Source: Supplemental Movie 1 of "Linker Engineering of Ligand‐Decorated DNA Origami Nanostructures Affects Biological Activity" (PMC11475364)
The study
The authors attach streptavidin (STV) to biotin groups on flat DNA origami nanostructures (DON) and compare three linker designs: conventional (CL), single-stranded (SL) and bidentate (BL). In separate experiments they test ligand-carrying DON on cells.

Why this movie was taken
It is an example of BL-DON, in which each site has two flexible dT7 strands presenting two biotins close together. No cells are filmed. DON were adsorbed on mica and covered with buffer containing 200 nM STV, then scanned by high-speed atomic force microscopy at 20 frames per second (50 ms per frame) for about 105 s. Each DON is a rectangle of about 70 × 100 nm with five STV sites. Colours are presumably a false-colour height map; no colour key, scale bar or clock is shown. Playback timing of the file is uncertain, as many frames are repeats.

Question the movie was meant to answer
Is STV present or absent at each binding site on the DON over time, and does this change during scanning?

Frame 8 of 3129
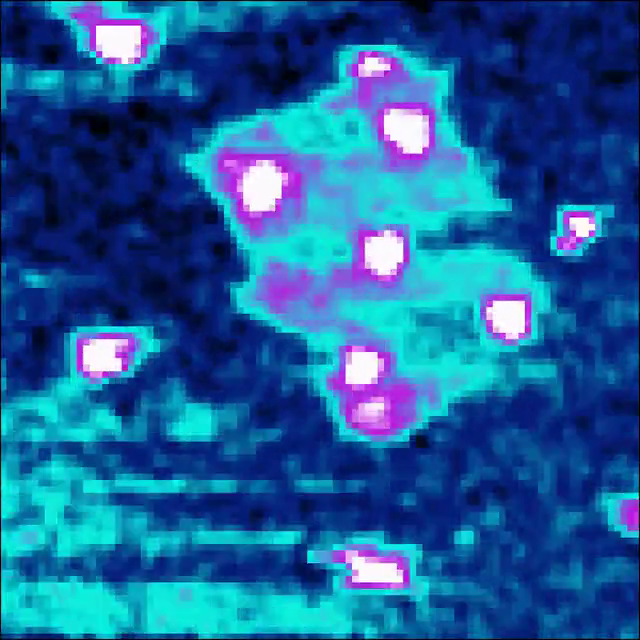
The system is a DNA sheet that holds proteins at set positions. The DON is a flat rectangle of DNA helices folded by base pairing, and each of its five sites carries two flexible dT7 strands ending in biotin. Streptavidin is a tetramer with four biotin pockets and one of the tightest non-covalent bonds known. In the bidentate design, one STV can in principle hold both biotins, so if one lets go the other keeps the protein close enough to rebind. The tip crosses each complex repeatedly and may push STV off, while the 200 nM STV in solution can refill a vacant site. The movie therefore tests how continuously each site stays occupied under that load.

At the start all five sites appear filled: five tall, compact peaks stand on the lower DNA sheet, four near the corners and one in the centre, like the five on a die. Height shows that STV is present, but not whether one or both biotins hold it. Two weaker peaks at opposite ends of the DON lie outside this pattern and could be loosely adsorbed STV or raised DNA. Similar isolated peaks on the mica are probably non-specifically adsorbed STV, and the low streaky patches may be mobile material caught between scan lines.

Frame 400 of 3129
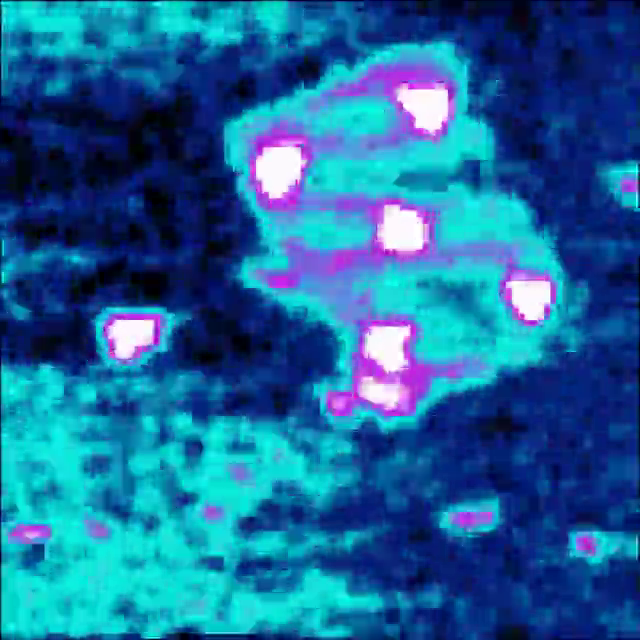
The five STV complexes hold while unanchored material around them keeps changing. Every biotin site carries a tall peak whenever it is sampled, over roughly 13 s if playback is real time, and the peaks keep their five-on-a-die arrangement as the view drifts. This fits two-biotin tethering, but a brief loss followed by rebinding or refilling from solution could fall between samples.

On the mica, small peaks appear, smear into broken trails and vanish, as expected for weakly adsorbed STV that diffuses or is pushed by the tip. One mica particle beside the DON stays throughout, so persistence alone does not prove biotin binding. The off-pattern peaks at the two ends fade and partly return, which suggests loose STV or flexing DNA rather than filled sites.

The DNA sheet itself yields: the gap in one long edge closes, then reopens with a notch opposite, probably as helices separate or lift under the tip. The STV nearby stays on despite this.

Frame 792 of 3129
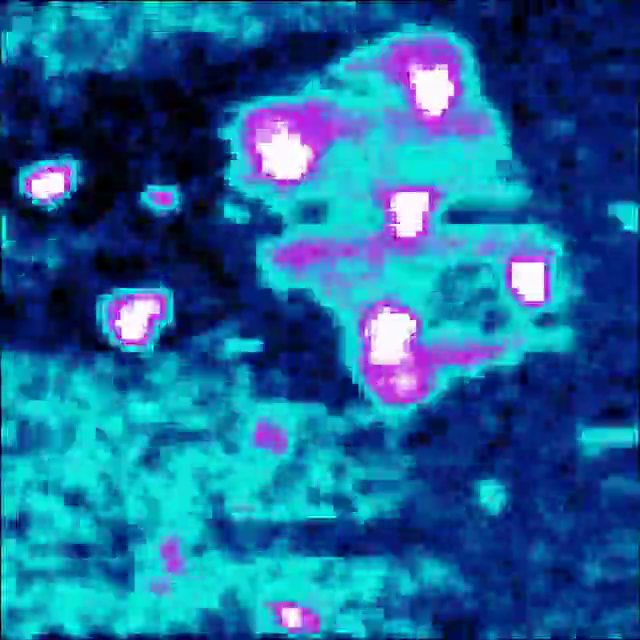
The biotin sites keep their STV while the DNA beneath them bends and separates. All five positions are occupied at every sampled moment, now about 27 s in if playback is real time. Two corners come closest to a loss. At one upper corner the STV peak shrinks to about a third of its usual area while the surrounding DNA is distorted and partly missing, and both then recover. The tip probably displaced that corner with STV attached, though unbinding and quick refilling cannot be excluded. About 2 s later a lower-corner STV shrinks to about a quarter, and the long-lived mica particle fades in the same view. Both lie on the same scan lines and both recover, so a momentary tip disturbance probably explains the pair better than two separate unbinding events.

Loose particles, probably STV, now visit the bare mica beside the DON more often. Some reach the DNA edge and are gone by the next sample, so contact with DNA alone does not seem to hold them.

The edge gap closes and reopens, and now a slit beside the central STV faces a notch opposite. Helices there are probably parting along a weak line, yet the central STV remains. The off-pattern end peaks still fluctuate at lower height, unlike filled sites.

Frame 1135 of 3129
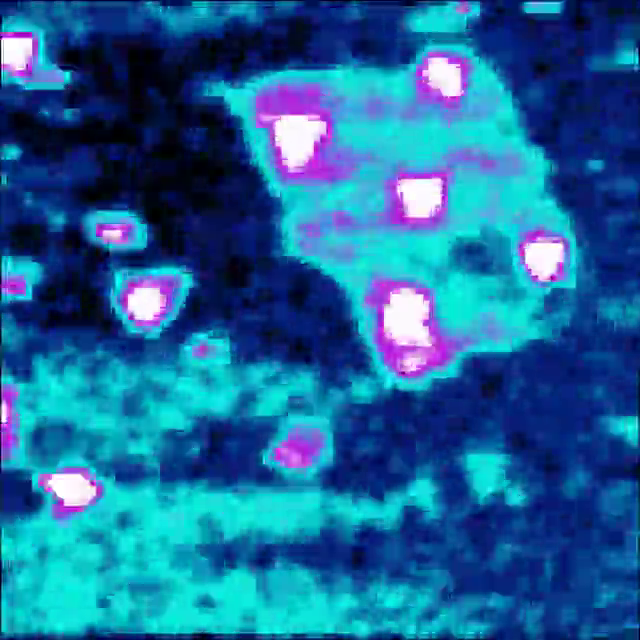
One biotin site now loses its STV peak outright and regains it, twice. At about 30 s and again at about 31.5 s, if playback is real time, the outer lower corner shows no tall peak, only DNA at ordinary sheet height, while the other four sites stay filled. The peak is back in the next view each time, so each absence lasts less than about 0.4 s. Because the DNA under the empty site is whole, displacement of the corner cannot explain it. STV was probably knocked off by the tip and replaced from solution or from loose STV nearby. Alternatively, one biotin may have kept hold while the protein swung out of the tip's reach. Just before the second loss the peak is cut short with a streak along the scan line, as expected if the tip disturbed it. Tip-driven loss and refilling at two-biotin sites is known from similar DNA origami (PMC7496922).

The low patch between this corner and its neighbour fills in both times the STV is missing, then returns with it. It is therefore probably not a fixed hole: bound STV may strain or move the DNA there, or make the tip track it badly.

Elsewhere, notches along the long edges open and close, so helices part and settle back. Loose particles repeatedly touch and leave the long-lived mica particle, so weak attraction or a sticky patch is possible.

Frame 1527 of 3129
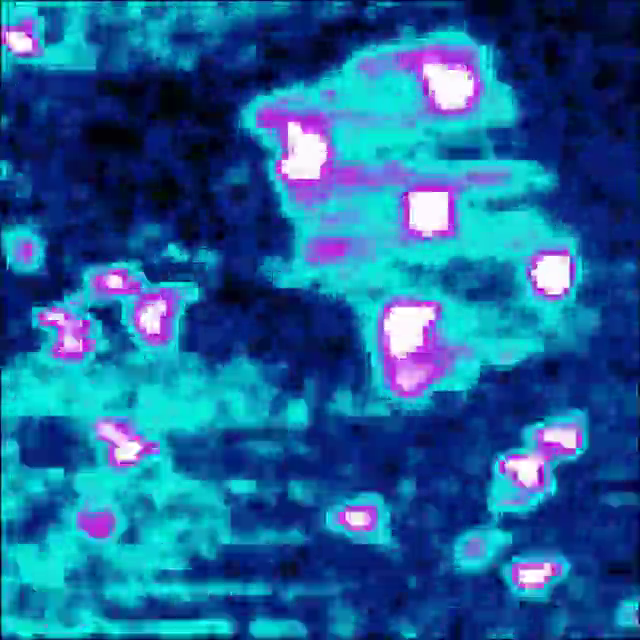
The biotin sites keep their STV through a burst of DNA splitting that nearly hides two of them. In the first second of this stretch the central STV shrinks to a small bump as the sheet parts along its row. About 0.6 s later a slit cuts the sheet on both sides of the outer lower corner, and its STV falls to a small, weak peak. Each regains its size by the next view, about 0.2 s later. Here DNA and protein fail together, unlike the earlier losses on whole DNA, so tilting or displacement by the tip is the likelier cause, although a quick exchange remains possible.

By about 51 s, if playback is real time, one long edge has opened between a corner STV and the central one, closed, then split into finger-like strips, probably helices parting or lifting under the tip. The slits follow the scan streaks, so displacement during a few scan lines may exaggerate them.

A tall particle, probably free STV, sits against the DNA corner beside one filled site but is soon gone, while the site's own peak remains. Contact without an available biotin seems too weak to hold it.

Particles keep meeting the long-lived mica particle: loose STV may attract weakly, or gather on a sticky patch of mica.

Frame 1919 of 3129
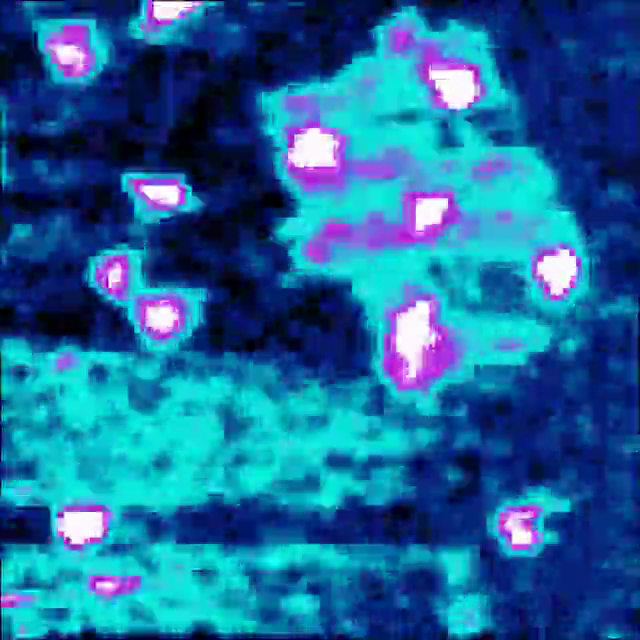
All five biotin sites still carry STV, now about 64 s in if playback is real time, and none drops out in any sampled view of this stretch. The central STV looks smaller in several samples but never disappears. It probably swings on its flexible dT7 strands or is nudged during the few scan lines that cross it, though a quick exchange between samples remains possible.

The DNA near it yields more: helices part almost across the sheet between the central and one corner STV, then rejoin, and smaller openings remain at the end. The low area between the two lower corners is now present more often than not, yet both of those sites stay filled. The protein's hold therefore does not depend on an intact sheet around it.

Tall loose particles press against filled corners and are soon gone, while each site's own STV stays. On the mica, the long-lived particle keeps a smaller neighbour in most views, with short breaks. A pairing that lasts this long favours a locally sticky patch of mica or weak STV–STV attraction over chance encounters.

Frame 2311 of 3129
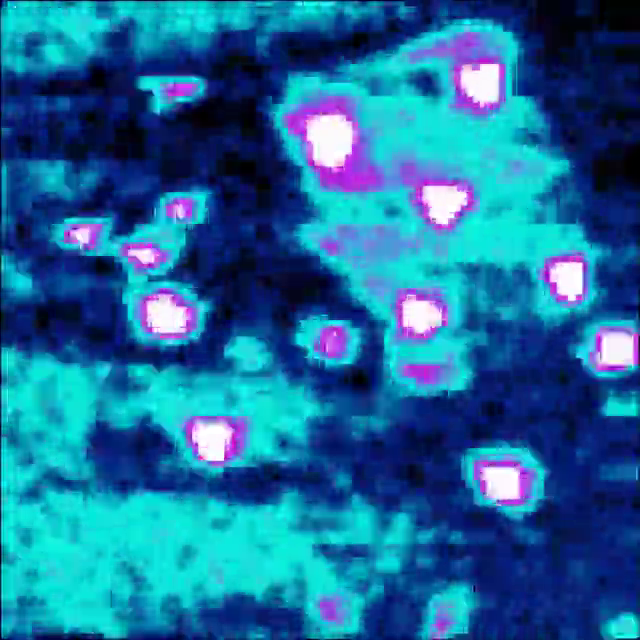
Within about 2 s, three of the five biotin sites shrink in turn as the DNA sheet splits repeatedly, and all three recover. At about 65.6 s, if playback is real time, the outer lower-corner STV drops to a low bump as a deep slit opens beside it. An upper-corner STV then shrinks as the sheet breaks into strips, and the central STV twice falls to a small bump as the helices part along its row. Finally the outer lower corner stays small over three successive views, about 0.4 s or more, with the sheet again cut across. In every case DNA and peak weaken and return together, which favours the tip tilting or dragging a loosely supported site over loss and refilling, though neither can be excluded. For the rest of the stretch all five sites are filled.

At one end, a strip of DNA stands apart from the sheet, then rejoins around a small hole. At the other, the low area between two filled corners keeps returning, and by now much of the outermost strip is missing from view, probably lifted or displaced.

On the mica, the long-lived particle's single neighbour gives way to a loose group of three, while other particles come and go. Their shifting positions contrast with the fixed, biotin-held STV.

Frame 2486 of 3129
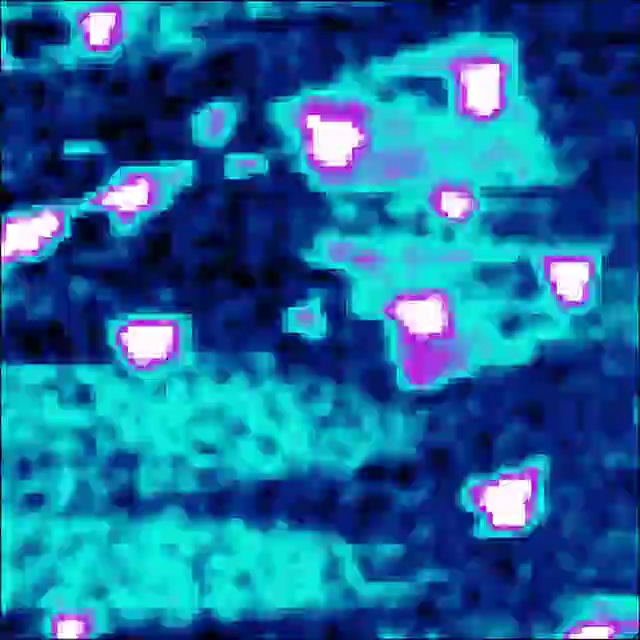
One biotin site drops and recovers with its DNA, which points to displacement more than loss. About 2 s into this stretch, the outer lower corner falls to a small, low bump as the DNA between it and the neighbouring corner largely disappears from view. A full-height peak is there in the views just before and after, so the dip lasts less than about 0.4 s. The bump still stands above the sheet, and DNA and peak go and return together. This differs from the earlier losses at the same corner, where the peak vanished from whole DNA. STV probably stayed tethered while the tip pushed the corner aside, but identity cannot be read from height, and a fast replacement would look similar.

The other four sites stay filled. The central STV shrinks when helices part beside it, fitting a less well-supported tether. The outermost strip is largely back by the end, supporting lifting over permanent breakage.

Loose particles, probably STV, touch one filled corner and leave. The long-lived mica particle repeatedly gains and loses neighbours and shifts slightly relative to the DON, suggesting weaker anchoring than at the biotin sites.

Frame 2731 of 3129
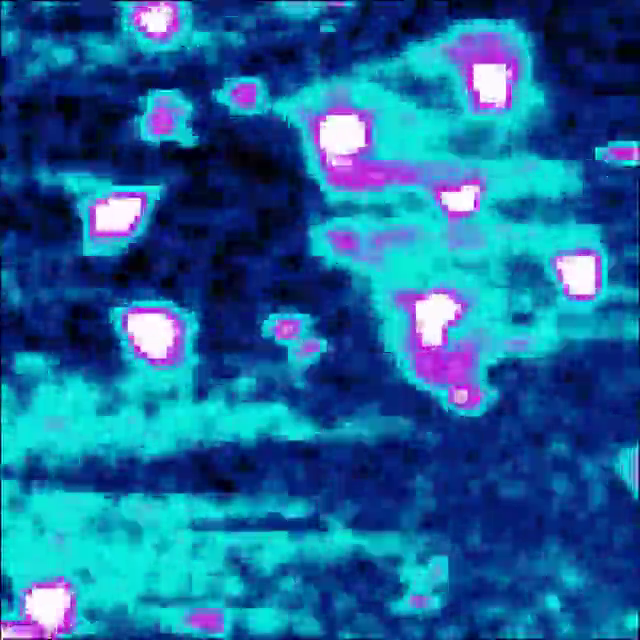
The biotin sites hold their STV while the DNA gives way, now about 92 s in if playback is real time. All five positions are filled at every sampled moment, but two are tested. About 2 s into the stretch the sheet parts right across at the central site and its STV falls to a small peak, then both recover by the next view, about 0.2 s later. Roughly 4 s after that, most of the sheet between the two lower corners drops out of view, leaving both STV on narrow remnants of DNA, the outer one at about half its usual size. The sheet is back in the next view, so its helices were probably lifted or pushed aside rather than broken. STV can therefore stay in place on DNA that is briefly almost gone from view.

Later the helices part into finger-like strips beside the central STV, which ends smaller but present.

Loose particles more than once line up against one filled lower corner and separate again, probably weakly held STV. The long-lived mica particle gathers a cluster, then ends without adjoining neighbours, again showing contacts far more transient than biotin binding. Exchange between the sampled views remains possible.

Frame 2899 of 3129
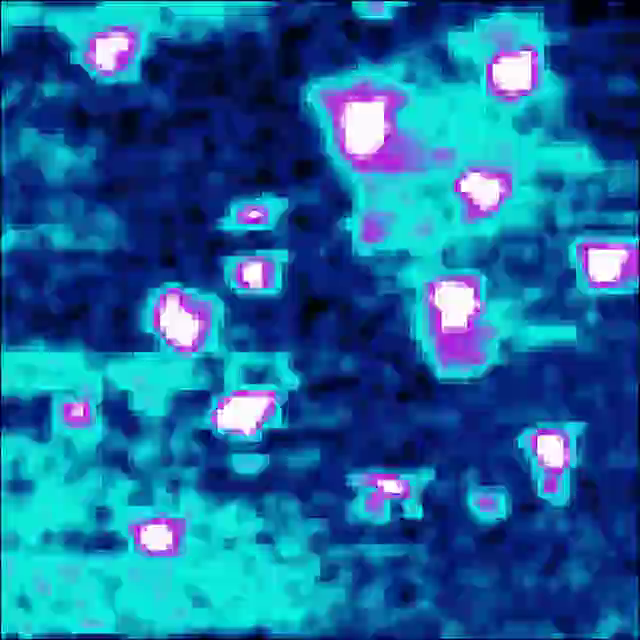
The outer lower corner loses its STV peak completely once more, and the damaged-looking DNA beside it closes at the same moment. At about 96 s, if playback is real time, nothing taller than the sheet stands at that site, and the area between the two lower corners, low in almost every other late view, is filled with DNA. In the views just before and after, less than about 0.4 s apart, a tall peak is there and the opening is back. As in the two early losses, a continuous sheet without its peak argues for true unbinding, then quick refilling, or for STV swinging out of the tip's reach on one tether. It also shows that the opening is not simply broken DNA. It depends in some way on the bound STV, perhaps because the tip drags or lifts the corner through the protein.

Twice earlier in the stretch the same STV shrinks as the sheet opens beside it, and the central STV shrinks as helices part along its row, but these recover together with the DNA, as displaced sites would. The other four sites stay filled. A tall particle, probably free STV, presses beside the other lower corner and is then gone, leaving the site's own peak in place.

A new tall particle on the mica near the DON lasts about 5 s, showing again that persistence is not unique to biotin binding.

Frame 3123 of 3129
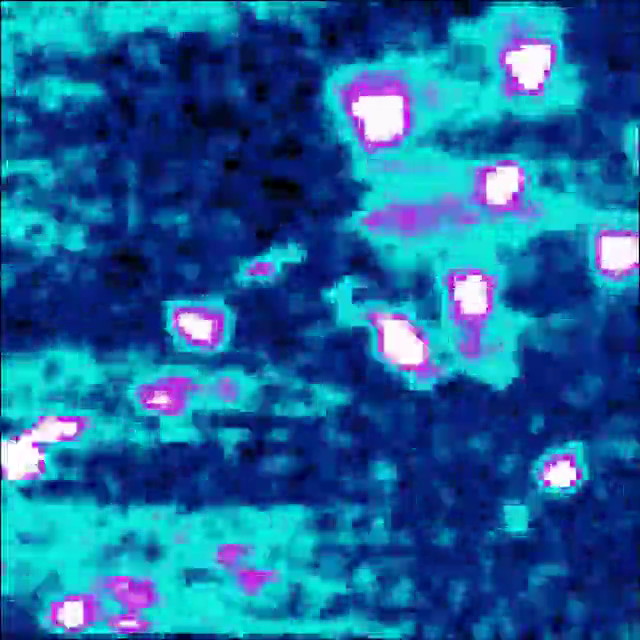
All five biotin sites carry STV in every sampled view through the end, about 105 s if playback is real time, while the DNA between the two lower corners stays open. The outer lower-corner STV shrinks once, about 1 s into this stretch, and is full height again in the next view, about 0.2 s later, either by tilting on its tethers or by unseen loss and refill. The opening beside it is now steadier than before. Yet the same area filled in completely just before this stretch, when that corner had no STV peak, so the opening is better read as helices held down, strained or badly tracked beside bound STV than as proven breakage. By the end another deep slit separates the upper-corner and central sites, and that corner's STV narrows with it.

Late on, a tall loose particle, probably free STV, presses against the other lower corner, while that site keeps its own peak. A second mica particle also persists almost throughout, so nonspecific adsorption can be long-lived.

The movie therefore shows near-continuous occupancy on a yielding DNA sheet, with rare, very short absences at one corner. It cannot show whether two biotins hold each STV, or whether the same STV is there before and after each absence.

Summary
The DON is a flat sheet of DNA helices with five sites, each designed with two flexible dT7-biotin strands. STV has four biotin pockets, so one protein can in principle hold both biotins at a site. If one lets go, the other could keep the protein close enough to rebind, while STV in solution could refill an empty site.

All five sites are filled at the start and at the end, about 105 s later if playback is real time, while loose particles, probably STV, come and go on the mica. From the first seconds the helices part and rejoin, probably under the tip. At about 30 s, 31.5 s and 96 s the outer lower corner loses its tall peak completely for less than about 0.4 s, each time on a whole DNA sheet. At about 38–39 s, 66–67 s and 79 s, peaks shrink together with the splitting DNA and recover with it. After about 96 s the DNA between the lower corners stays open, yet all five peaks remain.

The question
STV is present at nearly every site in nearly every view, with no lasting loss. Of about 520 views through the movie, four sites are never empty and the outer lower corner has no tall peak above the sheet in three (frames 895, 943 and 2869). These three are the best candidates for real unbinding, because the DNA there is intact; the peak is back in the next sampled view. Refilling by another STV, or the same STV swinging out of reach on one biotin, would both fit. Other work on DNA origami saw similar loss and refilling at two-biotin sites under the scanning tip (PMC7496922). Dips in which the DNA fails too (for example frames 1969 and 2371) are more likely displacement.

The movie therefore answers partly: occupancy is nearly continuous, but not uninterrupted. Events shorter than about 0.2 s are unseen, and one STV looks like another. It cannot show that two biotins hold each protein. In the study's companion SL and CL examples, some sites that start filled are later empty in most views, unlike here, but single examples, scanned perhaps under different conditions, do not prove that BL is better.

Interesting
1. The opening between the lower corners depends on the bound STV. It grows through the movie, but closes in all three views in which the outer corner's peak is missing, and reopens when the peak returns. I am confident of the link and unsure of its cause: the protein may pass tip force to the DNA, strain the helices, or make the tip track badly beside it. Early on it sometimes closes with STV present. Rotating the scan direction, lowering tip force and imaging the same DON with biotin-blocked STV would separate these.

2. The three complete losses all occur at one site, the outer lower corner. Its tethers or local DNA may be weaker, or it may hold STV by only one biotin. Confidence is low with three events on one DON. Counting losses per site over many DON would test this.

3. Loose particles gather beside the long-lived mica particle (frame 1919) and press against filled corners (near one in frame 3123). Weak STV–STV attraction or sticky mica is plausible, with low to moderate confidence. Measuring dwell times across salt concentrations, with and without DON, would help distinguish them.

